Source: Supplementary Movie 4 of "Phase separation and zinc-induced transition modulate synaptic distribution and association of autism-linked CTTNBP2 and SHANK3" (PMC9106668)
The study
The authors examine the physical behaviour of CTTNBP2, a neuronal protein linked to autism. Much of its C-terminal part is predicted to be intrinsically disordered. They study it in cultured cell lines, in cell lysates, as purified protein, in cultured mouse neurons and in mice, and test the effects of zinc and autism-linked mutations.

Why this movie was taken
It is part of the basic description of the purified protein, with no cells present. Full-length CTTNBP2 tagged with GFP was made in insect cells and purified. The protein (10 µM) was mixed with 3% polyethylene glycol (PEG), a crowding agent, and observed in real time on an LSM980 microscope with Airyscan 2. Green is GFP, so it shows where CTTNBP2 is. No zinc or mutation is mentioned for this recording. It is one of three example recordings, shown as a single panel. The matching figure shows stills at 400-s intervals; the movie's frame interval is not stated, and no clock or scale bar is visible in the frames supplied.

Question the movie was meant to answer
How is the purified protein distributed in the crowded solution, and does its distribution or shape change over time?

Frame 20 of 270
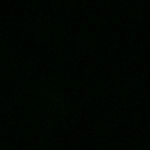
The system is a single purified protein, GFP-tagged CTTNBP2, in cell-free solution, so anything it builds must come from its own interactions. In neurons, CTTNBP2 works mainly at dendritic spines, where other studies show that it binds the actin regulator cortactin and helps maintain spine structure. Its N-terminal coiled-coil region supports self-association, and much of the rest is predicted to be disordered [PMC7654188]. Such a combination can give a protein many weak contact points, enough in other scaffold proteins to drive condensation. PEG takes up volume and favours protein-protein contact, a rough stand-in for crowded cytoplasm. The experiment asks whether 10 µM CTTNBP2 stays dispersed or gathers into assemblies, and whether these flow and fuse like liquid or hold their shape like a gel or aggregate.

At this point CTTNBP2 shows no sharp assembly in the imaged plane. A very faint, diffuse GFP signal has been rising across the field over the preceding frames, and one broad patch is now slightly brighter than the rest. Both lie close to the display floor, where compression is strong. They would fit protein that is dispersed or in unresolved clusters, together with light from condensates still outside the focal plane. This near-empty field is the baseline for judging any later assembly.

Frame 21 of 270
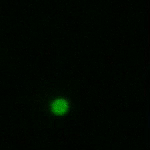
CTTNBP2 has gathered into a dense condensate: a single round body, filled fairly evenly with GFP, now stands in solution that remains almost dark. Most of the protein visible in this plane is therefore in the condensed body, with little in the surrounding dilute phase. The near-circular outline fits a liquid droplet, in which many weak, exchanging contacts let surface tension minimise the surface. One round shape cannot exclude a gel that rounded up before setting; fusion and relaxation would be a stronger test.

The droplet appears within one frame already large, with no small precursor seen growing here, so it probably assembled elsewhere in the solution and sank or drifted into focus. The broad faint patch at this spot one frame earlier supports that, since it is what a nearby droplet out of focus would give. Very fast growth between frames is possible but less likely, since the frame interval is unknown.

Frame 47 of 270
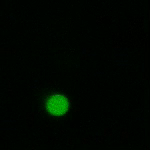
The CTTNBP2 condensate enlarges smoothly, its diameter rising by nearly 30% and its cross-section by roughly 60%, while it stays round and evenly filled. If this is true growth, CTTNBP2 molecules are probably joining from the dilute phase, or droplets too small to see are merging into it. The faint GFP spread across the field falls by about 40% over the same interval, as it would if dispersed protein or small clusters were being collected into condensates, although this signal lies near the display floor. Staying round while enlarging suits a liquid whose molecules rearrange as material arrives; a solid aggregate adding clumps would more likely turn irregular. No resolvable neighbour fuses with it, so that test of fluidity is still missing.

Growth is not the only reading. The droplet also becomes somewhat brighter and sharper-edged, as expected if it is settling and a wider section is entering focus, or if it is spreading on the glass. It expands mostly toward one side, where a faint halo suggests out-of-focus protein, while the opposite edge barely moves. A single plane cannot separate added protein from these changes in position or shape.

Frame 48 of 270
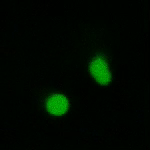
A second CTTNBP2 condensate joins the first in the imaged plane, and this one is not round: it is about one and a half times as long as wide, with a faint waist between a broader and a narrower end. It probably formed elsewhere and settled here, since it appears within one frame at nearly the first droplet's size, with no precursor visible at this spot. Both bodies have similar GFP brightness, as expected if they are the same dense protein phase, and the first droplet is essentially unchanged.

The waist suggests two droplets that met before reaching this plane and have partly merged, although that contact is not seen. A fluid pair should round up under surface tension, whereas a viscous or gel-like one would keep its shape, so its next changes offer the missing fluidity test. Drift during scanning or a tilted body with one end out of focus, which the blurred broader end allows, could also produce this outline.

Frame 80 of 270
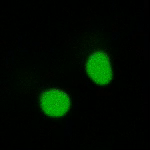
Both CTTNBP2 condensates present a larger section, through added protein, a change in position, or both. The rounder one's area rises by roughly 70% and the elongated one's by about 65%, most of it early, with little further change in the last few frames. GFP stays even, so any incoming protein has mixed in or spread without visible layers. Neither shrinks as the other enlarges, so there is no sign that one feeds the other.

Yet both expand mainly toward the same side while their opposite edges stay almost fixed. Growth from surrounding solution need not be so lopsided, so a shared cause such as settling, focal drift or directional spreading on glass probably contributes.

The elongated body loses most of its waist and becomes egg-shaped, compatible with slow fluid relaxation. But it lengthens as it widens, whereas rounding alone should shorten it, so fluidity remains unproven. The two bodies stay separate. A faint blurred patch brightens off the expanding side of each, probably condensed CTTNBP2 lying outside the focal plane.

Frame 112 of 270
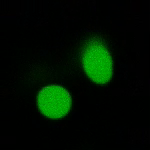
Both CTTNBP2 condensates keep presenting larger sections, so the earlier levelling-off was only a pause. The rounder one gains roughly 40% in area, and its slightly flattened outline becomes almost circular, as expected if surface tension is reshaping a fluid body. It now extends on more sides, though still most toward its earlier expanding side. This favours real growth somewhat more than before, without excluding settling through the focal plane. Its GFP brightness barely changes, which suits a dense phase that gains volume at a fixed concentration.

The elongated condensate loses the last of its waist but lengthens by about a quarter while widening less, so it becomes slightly more elongated, the opposite of free rounding. At its far end a haze brightens gradually and the sharp body extends into it. This is probably out-of-focus CTTNBP2, either a third condensate merging with it or a tilted part of the same body rising into the plane. Supply from there could outpace relaxation, but one plane cannot show whether they are joined.

The blurred patch off the rounder body shifts toward the gap between the two bodies as it brightens. Condensed CTTNBP2 outside the plane is therefore probably still moving or changing shape.

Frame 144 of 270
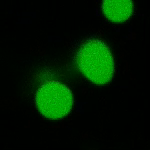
CTTNBP2 keeps arriving in already formed condensates: a third one enters at the edge of the field, beyond the egg-shaped body. It shows first as a dim, blurred cap, then one frame later as a sharp, large droplet some distance to the side, where it stays. If both are the same droplet, it drifted, sank into focus and probably lodged on the glass. That supports arrival over growth in place as the source of new bodies. Once there it widens by nearly a fifth on its visible sides, so this landed droplet too gains protein, settles further or spreads.

The egg-shaped condensate gives a hint of fluidity. The haze at its far end sharpens into the body, which widens by about a fifth and becomes blunter, while the full extent of body plus haze hardly changes. Surface tension rounding a merged, viscous liquid would do this, but without clear shortening a tilted body settling flat explains it equally well.

The round condensate gains about a quarter in area and stays nearly circular. Haze beside it, and between the two bodies, brightens, probably from more condensate out of focus that could supply them, though no contact is resolved.

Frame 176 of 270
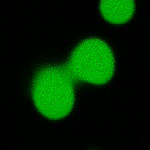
Two CTTNBP2 condensates appear to be joining, probably through dense protein lying just outside the imaged plane. The haze beside the round body brightens steadily and becomes continuous with it, drawing it out into an egg shape. The other body bulges toward it, and GFP of intermediate brightness comes to fill the gap. This looks like a liquid neck broadening as surface tension fuses droplets, gradually enough over many frames to suggest a viscous phase.

The far edges of both bodies stay almost fixed, however, whereas freely fusing droplets should draw their far sides inward. Adhesion to the glass could pin them, or one already merged body above or below could be settling into the plane. In that case, their earlier lopsided expansion toward the same side may also have been hidden condensate coming into view.

The third condensate keeps widening, by about 15% on all visible sides. It may be gaining protein from solution or still settling; it is cut by the edge of the field, so a partner beyond the edge cannot be excluded.

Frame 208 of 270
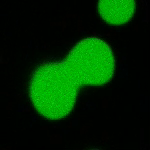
The two CTTNBP2 condensates now form one continuous body in the imaged plane, the clearest sign so far that they are joining. GFP in the bridge rises from intermediate to the same level as the lobes, the boundary between them disappears about midway, and the neck then broadens to roughly two-thirds of a lobe's width. The lobes have therefore probably become a single dense phase. Smoothing of the sharp notches on both sides of the neck is what surface tension would do to a viscous liquid, since inward-curving surfaces fill first.

The joined body hardly shortens, however: its far ends stay almost fixed. Adhesion to the glass, high viscosity or continued protein gain could each explain this. The bridge also brightens in place while the blurred upper edge of the formerly round lobe sharpens, so part of the change may be an already fused body settling into focus.

The separate third condensate stays round and widens by only about 7%, so slow enlargement continues without a visible fusion partner.

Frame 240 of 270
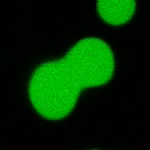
The fused CTTNBP2 condensate keeps relaxing, but gradually: its neck widens steadily by about a fifth, to nearly three-quarters of a lobe's width, and the notches on both sides become shallower and blunter. Continued filling of the inward curves argues against a gel that set soon after contact. It suits a dense phase whose weak contacts still break and re-form, letting surface tension move protein into the neck, probably against high viscosity. GFP stays even, with no seam between the lobes.

The far ends still do not draw in, so the section gains area instead of merely redistributing it. Protein must therefore be entering this plane, from solution or from condensate above or below. The haze along one lobe's upper side, where the edge advances, favours some out-of-plane supply or settling, and adhesion to the glass could also hold the ends.

The separate condensate stays round and widens by only about 5%, so gain without a visible partner continues slowly.

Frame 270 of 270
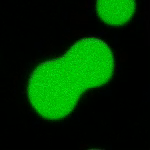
The fused CTTNBP2 condensate is still relaxing at the end of the recording, but it is far from spherical. Its neck widens by roughly another tenth, to nearly four-fifths of a lobe's width, and both inward curves become shallower. This is slower than before, as expected when flattening curves leave surface tension less to pull on. The isolated condensate keeps essentially the same width, so its earlier gain has nearly stopped. Most of the reshaping is thus confined to the neck, which favours local, curvature-driven flow. It does not settle the matter, because a round droplet cut near its equator would hardly change width with a small shift of focus.

GFP brightens by only a few percent, equally in the fused and isolated bodies, so fusion is not what makes the dense phase brighter. At another edge of the field a dim cap continues to brighten, probably a fourth condensate still arriving or enlarging.

The far ends still barely retract, so adhesion to the glass or protein from outside the plane probably contributes. Overall, purified CTTNBP2 forms dense, evenly filled condensates that appear to merge and slowly reshape without cellular partners under crowding. That fits a viscous liquid-like phase, although molecular exchange inside it was not measured here.

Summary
Purified CTTNBP2 forms condensates under crowding without cellular partners. Its self-associating N-terminal region and predicted disordered remainder probably provide many weak contacts, which PEG strengthens by exclusion. The imaged plane holds no sharp assembly at frame 20, only faint diffuse GFP that later fades as condensates accumulate. A round condensate appears at frame 21 and an elongated one at frame 48, both already large, so they probably formed elsewhere and settled or drifted into focus. Both present larger sections through frame 112, often expanding more on one side, which mixes possible protein gain with settling or spreading. A third condensate arrives at frames 128 to 129 and also widens where it landed, levelling off by the end. GFP fills the gap between the first two from frames 144 to 176, and by frame 208 they form one continuous body. Its neck widens from about two-thirds of a lobe's width to nearly four-fifths by frame 270, at a slowing pace. The notches soften as expected for a viscous liquid driven by surface tension, but the far ends barely retract and the body never becomes spherical.

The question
The movie answers the question partly. Distribution is clear: from frame 21 onward, visible CTTNBP2 is concentrated in dense, evenly filled condensates, with very little GFP in the surrounding solution. Shape also changes over time: sections enlarge (frames 21 to 144), two bodies become continuous (144 to 208), and their neck broadens (208 to 270). This supports slow, liquid-like fusion. It is not conclusive, because the bridge partly brightens in place and an already joined body may have settled into focus. Condensate formation itself was not seen, and molecular exchange was not measured. Without a clock no fusion rate can be given. If two or more of the published stills at 400-s intervals come from this recording, and frames are evenly spaced, frames 208 to 270 cover at least about 90 s with rounding unfinished. Four other condensates of 3 µm radius fused with characteristic times of about 0.03 to 1.8 s [PMC8514506], though droplet size is unknown here.

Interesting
First, the fused body's neck fills while its far ends stay nearly fixed. Adhesion to the glass could pin it, or viscosity could be high; I am moderately confident that something beyond free fusion is involved. Z-stacks on passivated and untreated glass, or fusion in optical traps, would test this.

Second, GFP brightens by about 8% from frame 208 to 270, equally in the fused and isolated condensates. Condensates in companion Movie 5 brighten along the same course; matching background fluctuations suggest that it is another part of the same recording. Those in Movie 3 hardly brighten. The cause is therefore field-wide, such as general maturation, settling or imaging, rather than fusion; confidence that the dense phase is concentrating is low. Calibrated volume imaging, with FRAP at early and late times, would separate these.

Third, the third condensate stays close to the fused body through frame 270 without visible contact. In Movie 5 a small condensate likewise barely moves until an enlarging neighbour reaches and joins it. Condensates may therefore be anchored, so that fusion depends on where they land and how far they enlarge; confidence is moderate. Tracking many droplets in three dimensions, with and without surface coating, would show whether motion limits fusion.

